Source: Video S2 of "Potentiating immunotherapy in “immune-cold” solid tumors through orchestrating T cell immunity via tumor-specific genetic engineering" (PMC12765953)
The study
The authors build a plasmid, driven by a tumor-active TERT promoter, that makes tumor cells display an anti-CD3 antibody fragment and secrete the protein LIGHT, and test how this affects T cells and tumors in culture and in mice.

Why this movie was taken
It belongs to a microfluidic contact test. B16-OVA mouse melanoma cells (green, CFDA-SE dye) are attached in a channel; OT-1 mouse T cells, which recognise OVA (red, CMTMR dye), are added and left for 60 min. PBS is then pumped through at 5 µl/min for 30 min during confocal imaging. If this is Video S2, the melanoma cells are untransfected controls; in Video S1 they carry the plasmid. Single panel, a 3D Imaris rendering: green surfaces, red spheres. 14 frames; the printed clock runs 0:00 to 0:13, units not stated. Scale bar 80 µm.

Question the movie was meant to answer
How do the T cells behave relative to the melanoma cells while fluid flows through the channel?

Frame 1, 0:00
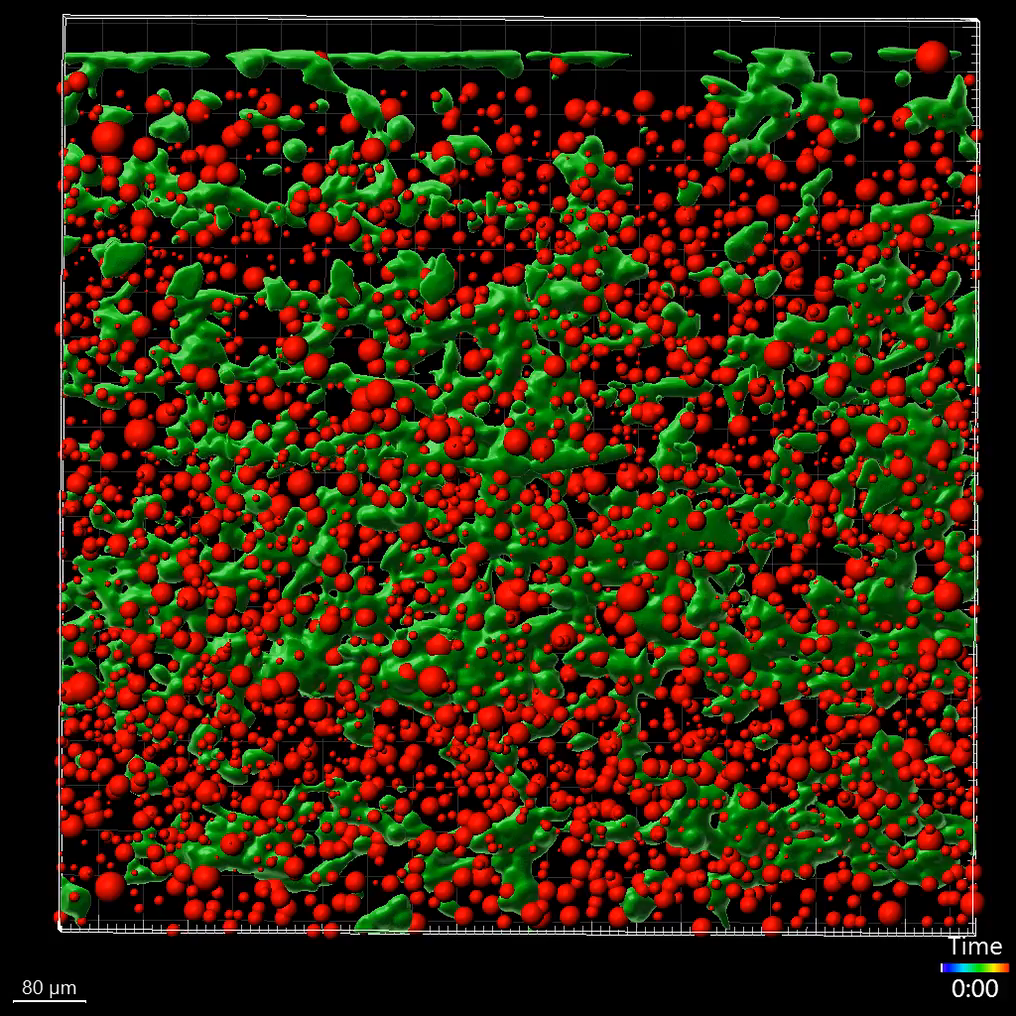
Two cell populations share a channel floor, and the test is whether contact between them withstands flow. B16-OVA melanoma cells, marked by CFDA-SE, adhere to the substrate. In this model they display an OVA peptide on the MHC class I molecule H-2Kb, which the OT-1 receptor of CD8 T cells, marked by CMTMR, recognises. Recognition normally signals through CD3, stops the T cell and switches its integrin LFA-1 to a high-affinity state that grips ICAM-1 on the target. Cultured B16 cells carry little MHC class I (PMC6895810), so natural engagement may be weak. Tumor-displayed anti-CD3 would bypass the peptide by binding CD3 directly; if these are the untransfected controls, only the native contacts are available.

At the start, the melanoma cells are well spread, joined into branching, elongated patches with open floor between them. After the 60 min incubation the T cells lie densely over both, but more thinly on the patches: they cover about a quarter of the patch interiors and over a third of the open floor. So there is no enrichment on tumor, and many T cells have settled without touching one. Proximity does not yet show binding; drag should separate held cells from loose ones. Spheres range from about 5 µm, smaller than a T cell, to about 30 µm. The largest probably represent clumps and the smallest weak, partly hidden or over-split signals, so sphere number is not an exact cell count.

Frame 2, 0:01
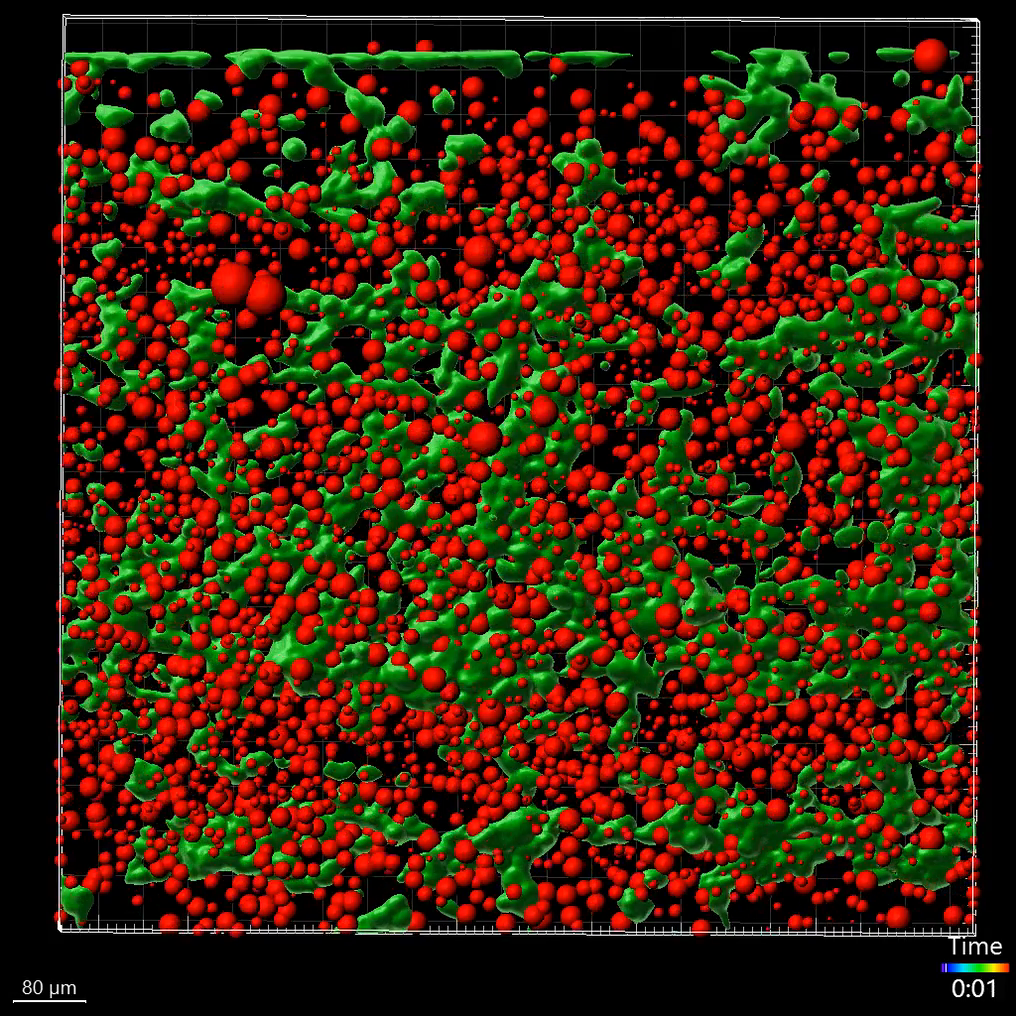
Most T cells appear not to be firmly held: their arrangement is largely redrawn in one interval, over melanoma patches as well as over open floor, while the main B16-OVA patches keep their positions. Drag on loosely settled cells is the likeliest cause. T cells can also crawl several micrometres per minute, and if the 14 frames span the 30 min of flow, each step lasts about two minutes, enough for crawling to contribute. Most individual cells cannot be matched, so speed cannot be read. Among the larger spheres that find a likely partner nearby, shifts one way along the channel are nearly twice as common as the reverse, a weak hint of drag.

The T cells remain as numerous as before, so those leaving are probably replaced from upstream; displacement has not become clearance. A large pair of spheres appears over the upper left patches, probably a drifting clump. About one in five of the larger spheres recurs in place beyond what chance would give. Two on a central patch do so, but recurrence is commoner over open floor than over patch interiors, so these are only candidates for true attachment to tumor. Some thin melanoma sheets shrink or fragment, which could be retraction, partial lifting or a surface-threshold effect.

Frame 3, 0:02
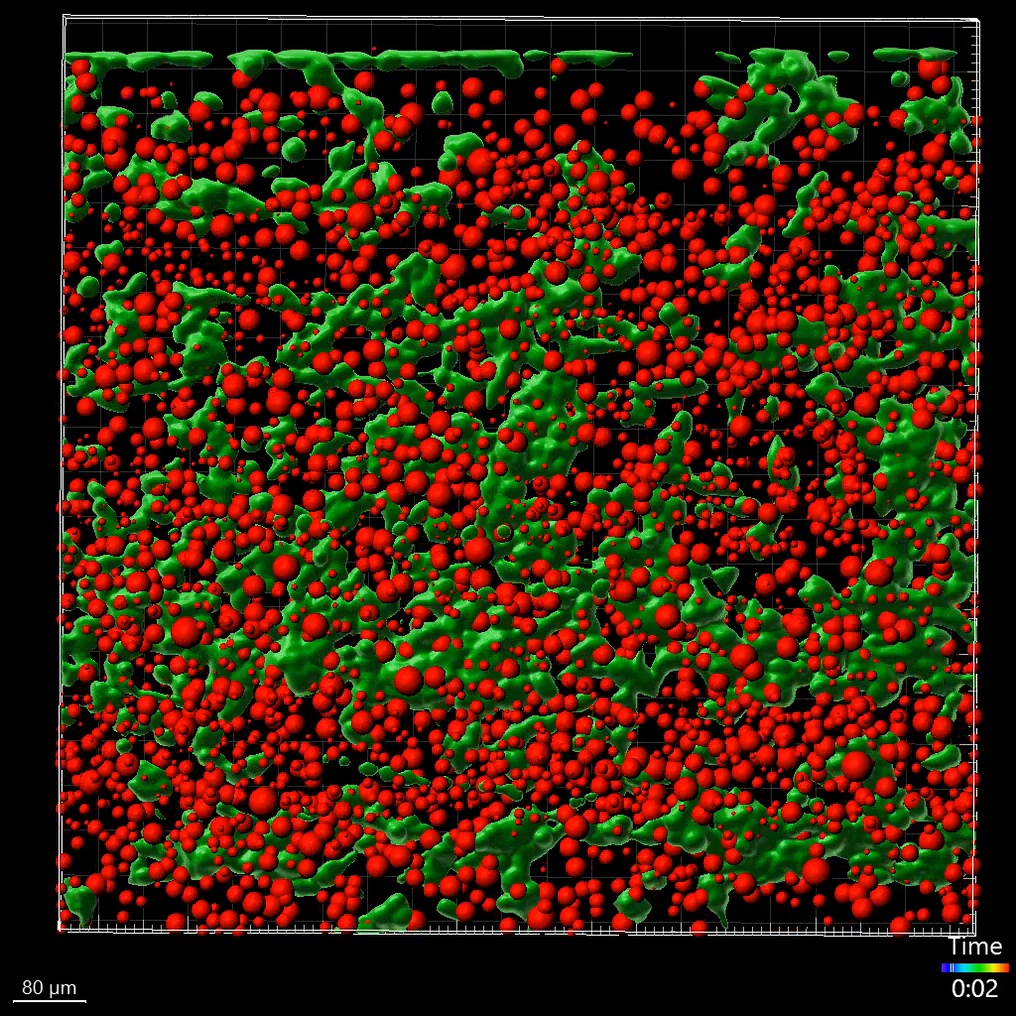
T-cell turnover continues, but it is uneven. The large pair over the upper left melanoma patches has gone, as expected of a passing clump, and the big spheres on the central patch are also lost, exposing more of its surface. That weakens the case for firm attachment there. Elsewhere T cells gather instead, partly covering the elongated patch to the right, so the population is redistributing without obvious clearance.

Several spheres keep their places between these two frames, some beside melanoma patches but others over open floor near the upper margin. Staying put is therefore not proof of tumor recognition: substrate adhesion could hold T cells too, and slower flow would spare them if that margin is a channel wall. Two frames cannot exclude chance replacement.

The main B16-OVA patches hold. Some thin parts disappear while others rejoin, which favours T-cell masking or surface thresholding over the retraction or lifting suggested earlier.

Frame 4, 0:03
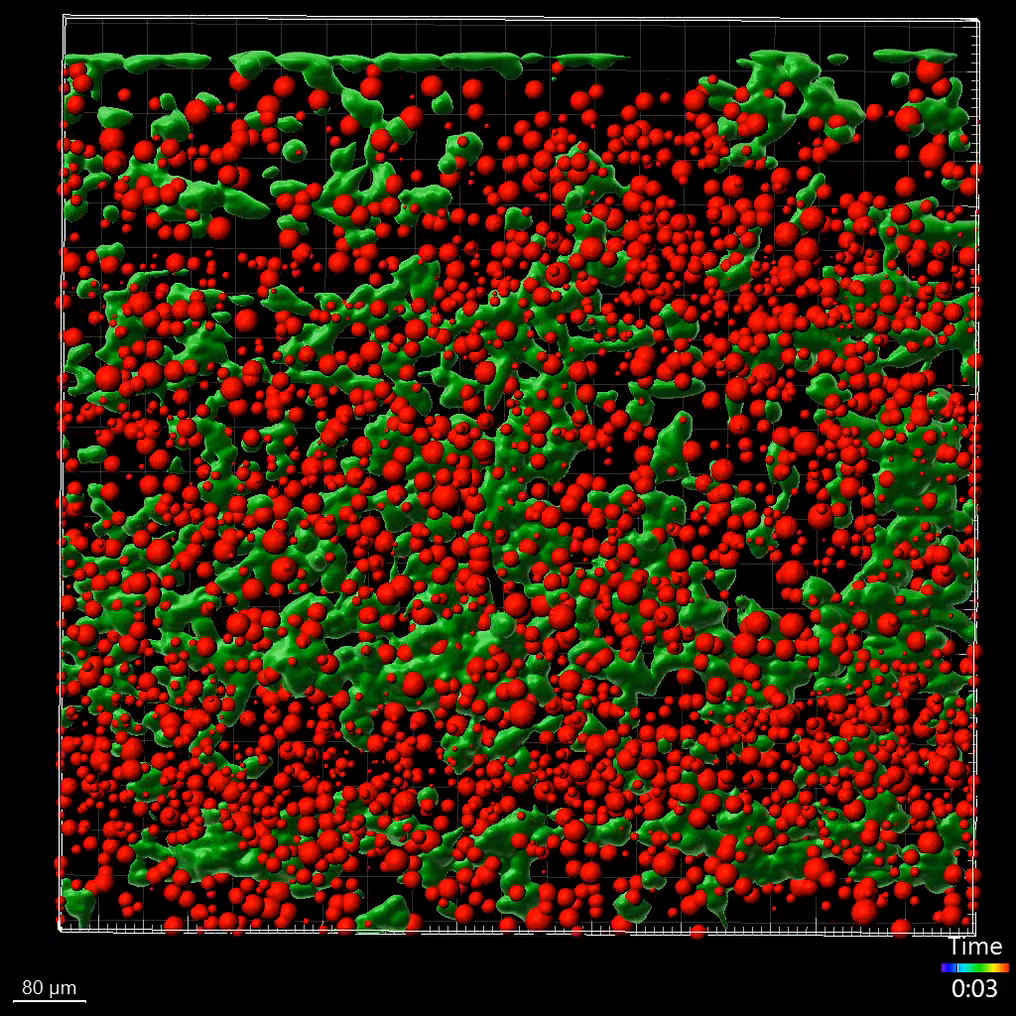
T cells keep exchanging, and where they gather does not follow the tumor cells. The densest new cluster lies largely over open floor between the upper central and right-hand melanoma patches, while the upper left thins and small T-cell spheres thin out in the gap right of the central patch. Transport and cell-to-cell crowding, probably uneven across the channel, explain this better than selective capture by B16-OVA cells. The upper part of the central patch, exposed a frame ago, carries several T cells again, so contacts there seem to be lost and remade.

A minority look steadier: single large spheres stay on a left-hand patch, on the upper central network and on a lower left patch. These may be held through the T-cell receptor and LFA-1, but others stay equally still over open floor near the upper margin, so nonspecific adhesion remains possible.

B16-OVA patches hold under flow, with only thin edges changing. There is still no clear net washout.

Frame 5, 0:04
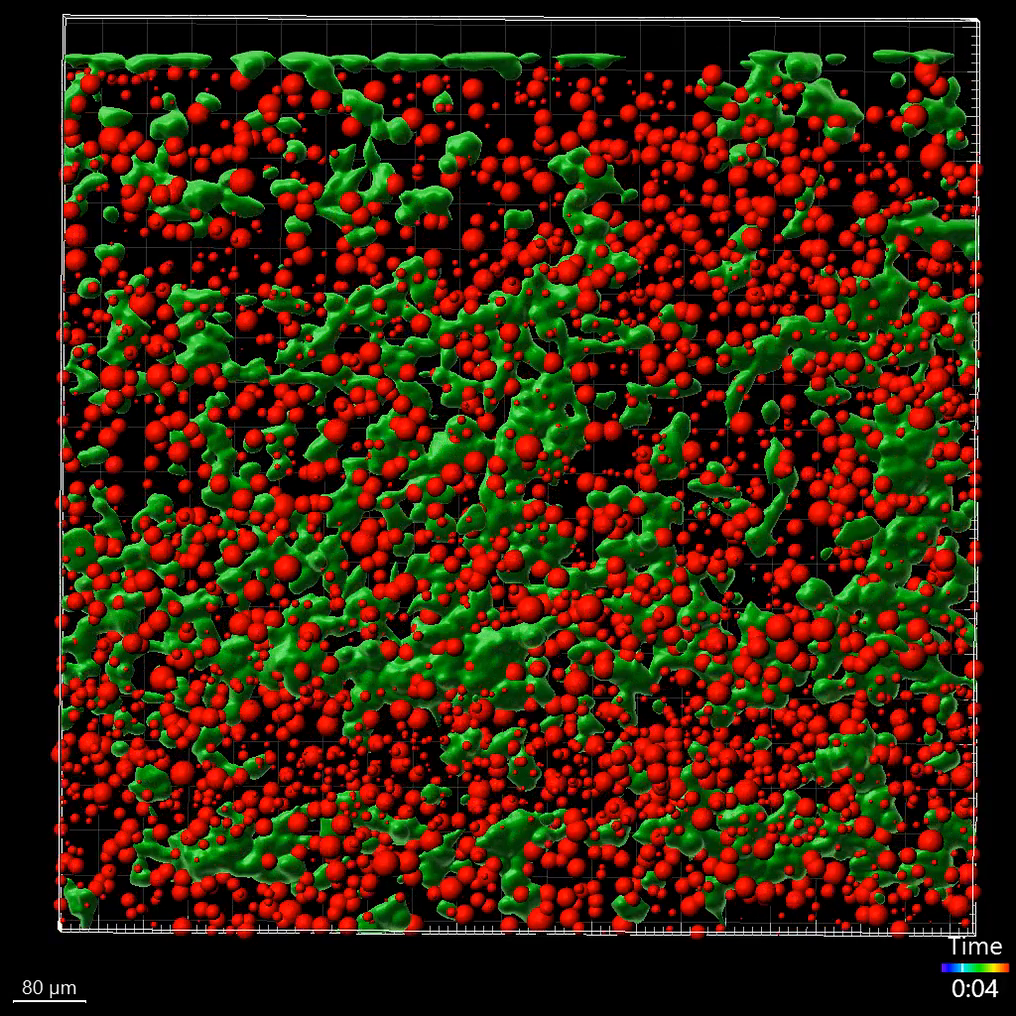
T cells now clear from the melanoma patches while the open floor stays crowded, so contact with B16-OVA cells is not what holds most of them. Those that crowded around the elongated right-hand patch have mostly moved off, leaving it exposed almost end to end; the gathering there was transient. Larger T-cell spheres also leave the central patch and the broad patch below it. T-cell cover over patch interiors falls by about a fifth, against only a few per cent on open floor, and larger spheres keep their places less often on the patches than off them. Flow is probably redistributing weakly held cells, with those perched on the raised tumor surface likely to feel more drag. More T cells appear near the upper margin and the lower floor stays crowded, so the total has barely changed and this is still not convincing washout.

The large spheres on the left-hand, upper central and lower left patches remain near their earlier positions, making sustained attachment there more likely. Several spheres over open floor near the upper margin persist too, so T-cell receptor engagement is not the only explanation.

The right-hand melanoma patch reappears with its branches in place as the T cells leave, which strengthens the masking explanation: the tumor cells probably stayed attached throughout.

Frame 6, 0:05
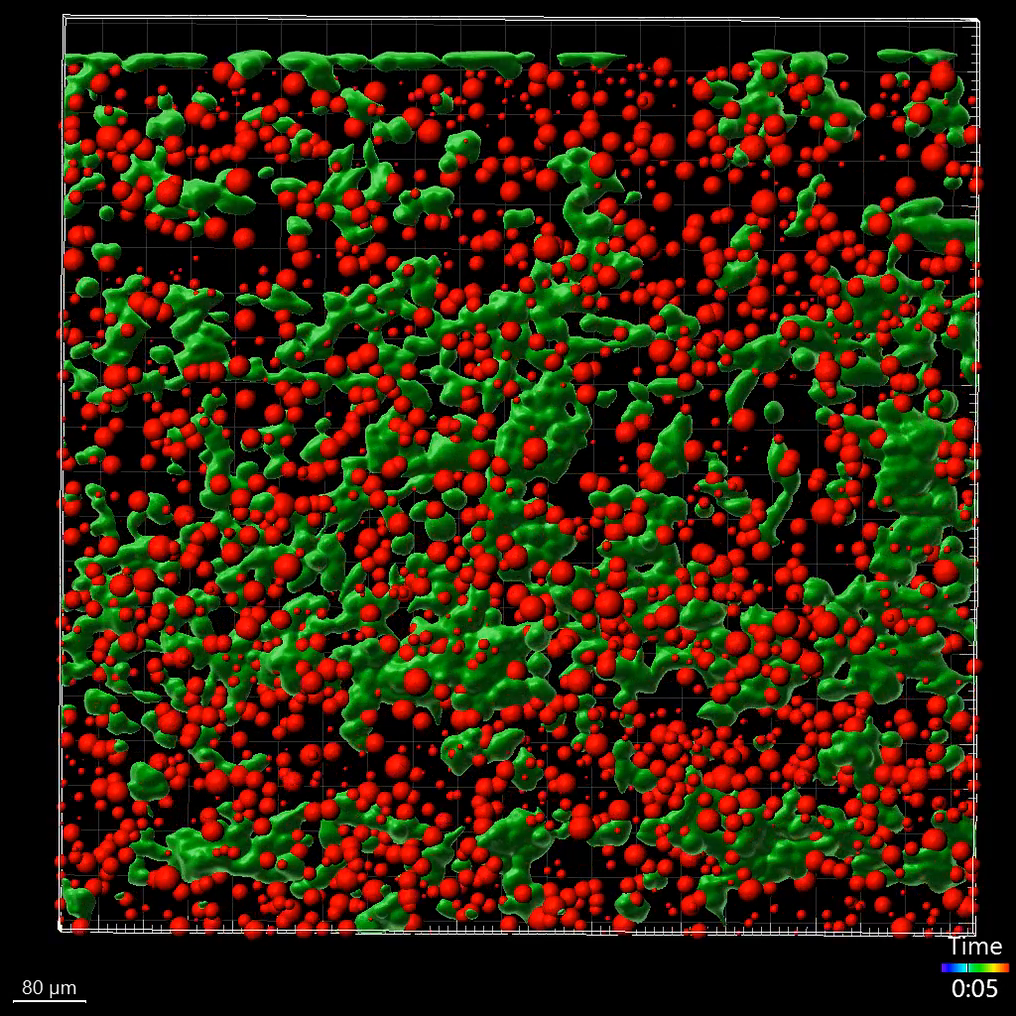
Net T-cell loss is now visible for the first time: about a quarter of the T-cell spheres go in one interval, across every part of the channel including the crowded lower floor, and departures outpace arrivals. Drag is probably removing weakly held cells as the upstream supply runs down. The smallest spheres drop most sharply, so a change in spot detection may exaggerate the loss, but larger spheres also leave the upper right floor.

Tumor contact gives no protection. Spheres over patch interiors fall by about a third, somewhat more than those on open floor. T cells largely leave the broad right-hand B16-OVA patch and much of the central one, so most cells lying over tumor were probably not locked there by receptor and integrin engagement. A minority remains: large spheres on the central patch, on a left-hand patch and on the slender melanoma cell between the central and right-hand patches hold nearly still. Others hold over open floor, so resistance to flow is not specific to tumor contact.

The melanoma patches keep their outlines as T cells go, so B16-OVA adhesion to the substrate outlasts most T-cell attachment.

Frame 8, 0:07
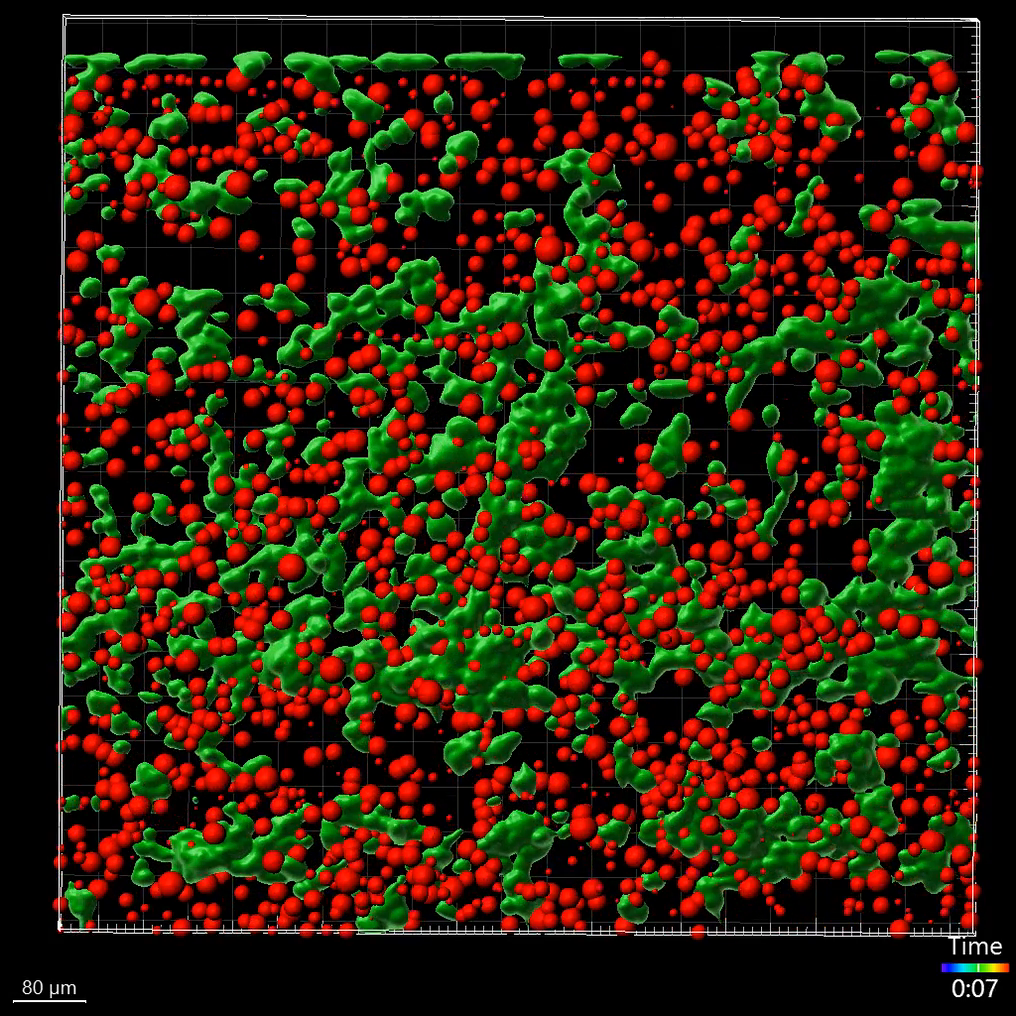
T-cell loss slows and the remaining population steadies, as expected once drag has taken the most weakly held cells. The loss that continues falls hardest on tumor: spheres over the interiors of B16-OVA patches drop by roughly a quarter to almost a half, against about 15% on open floor, and the broad right-hand patch is conspicuously cleared. Many of these are small spheres, so detection may contribute, but the contrast is the opposite of selective capture. Elsewhere most larger spheres now keep their positions from step to step, so individual T cells or clumps can usually be matched, which early on held for only a minority.

Some steady T cells touch tumor: one stays beside the slender melanoma cell and others on the tumor network below it. Receptor and LFA-1 bonds could hold them, but T cells near that slender cell hold equally still over open floor, so binding to the substrate remains just as plausible. The large sphere on the central patch, earlier counted as held, becomes several small ones in the same place. A clump may have loosened there, or spot detection split it, so some T cells probably remain.

The melanoma patches stay anchored, with only thin edges changing.

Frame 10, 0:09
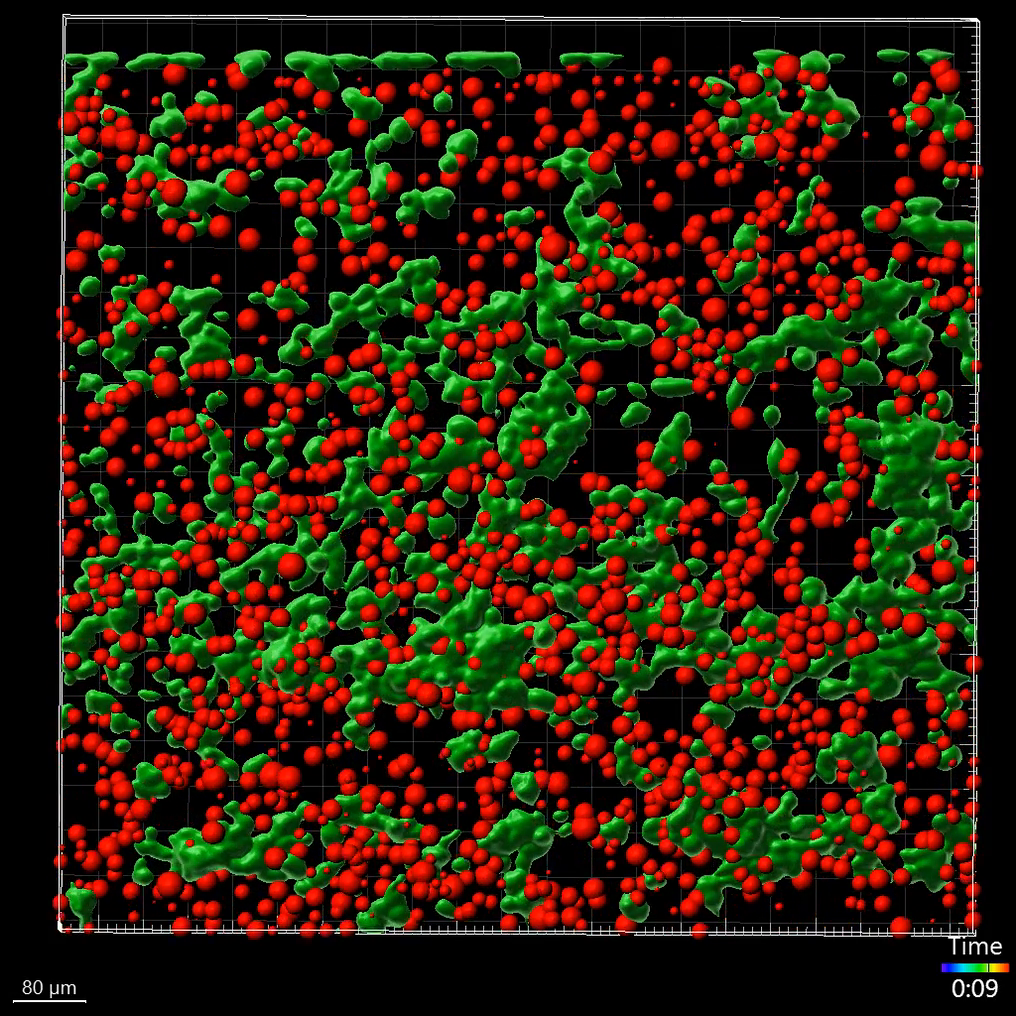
The remaining T cells are now mostly a held population: about 85% of the larger spheres keep their places at each of two successive intervals, far above chance replacement. Drag has probably already taken the weakly bound fraction, and those left resist the same flow. Loss has become small and patchy, mainly of small spheres such as a short row along the lower central melanoma patch, where spot detection may contribute.

T cells beside the slender melanoma cell and over the network below it stay put, as do the small ones on the central patch, supporting retained cells there. Receptor–LFA-1 adhesion could explain these, but T cells on open floor hold at least as well, so nonspecific binding remains a rival. A small minority shift by a few micrometres, about twice as often one way along the channel as the other. Slippage under drag fits that bias better than random crawling or position error. Directed crawling is also possible, since T cells on ICAM-1 can crawl upstream in other flow chambers (PMC6527389) and nothing here marks the flow direction. On the lower right network a large sphere gives way to a tight group of smaller ones, either a loosening clump or re-split detection.

The B16-OVA patches remain anchored.

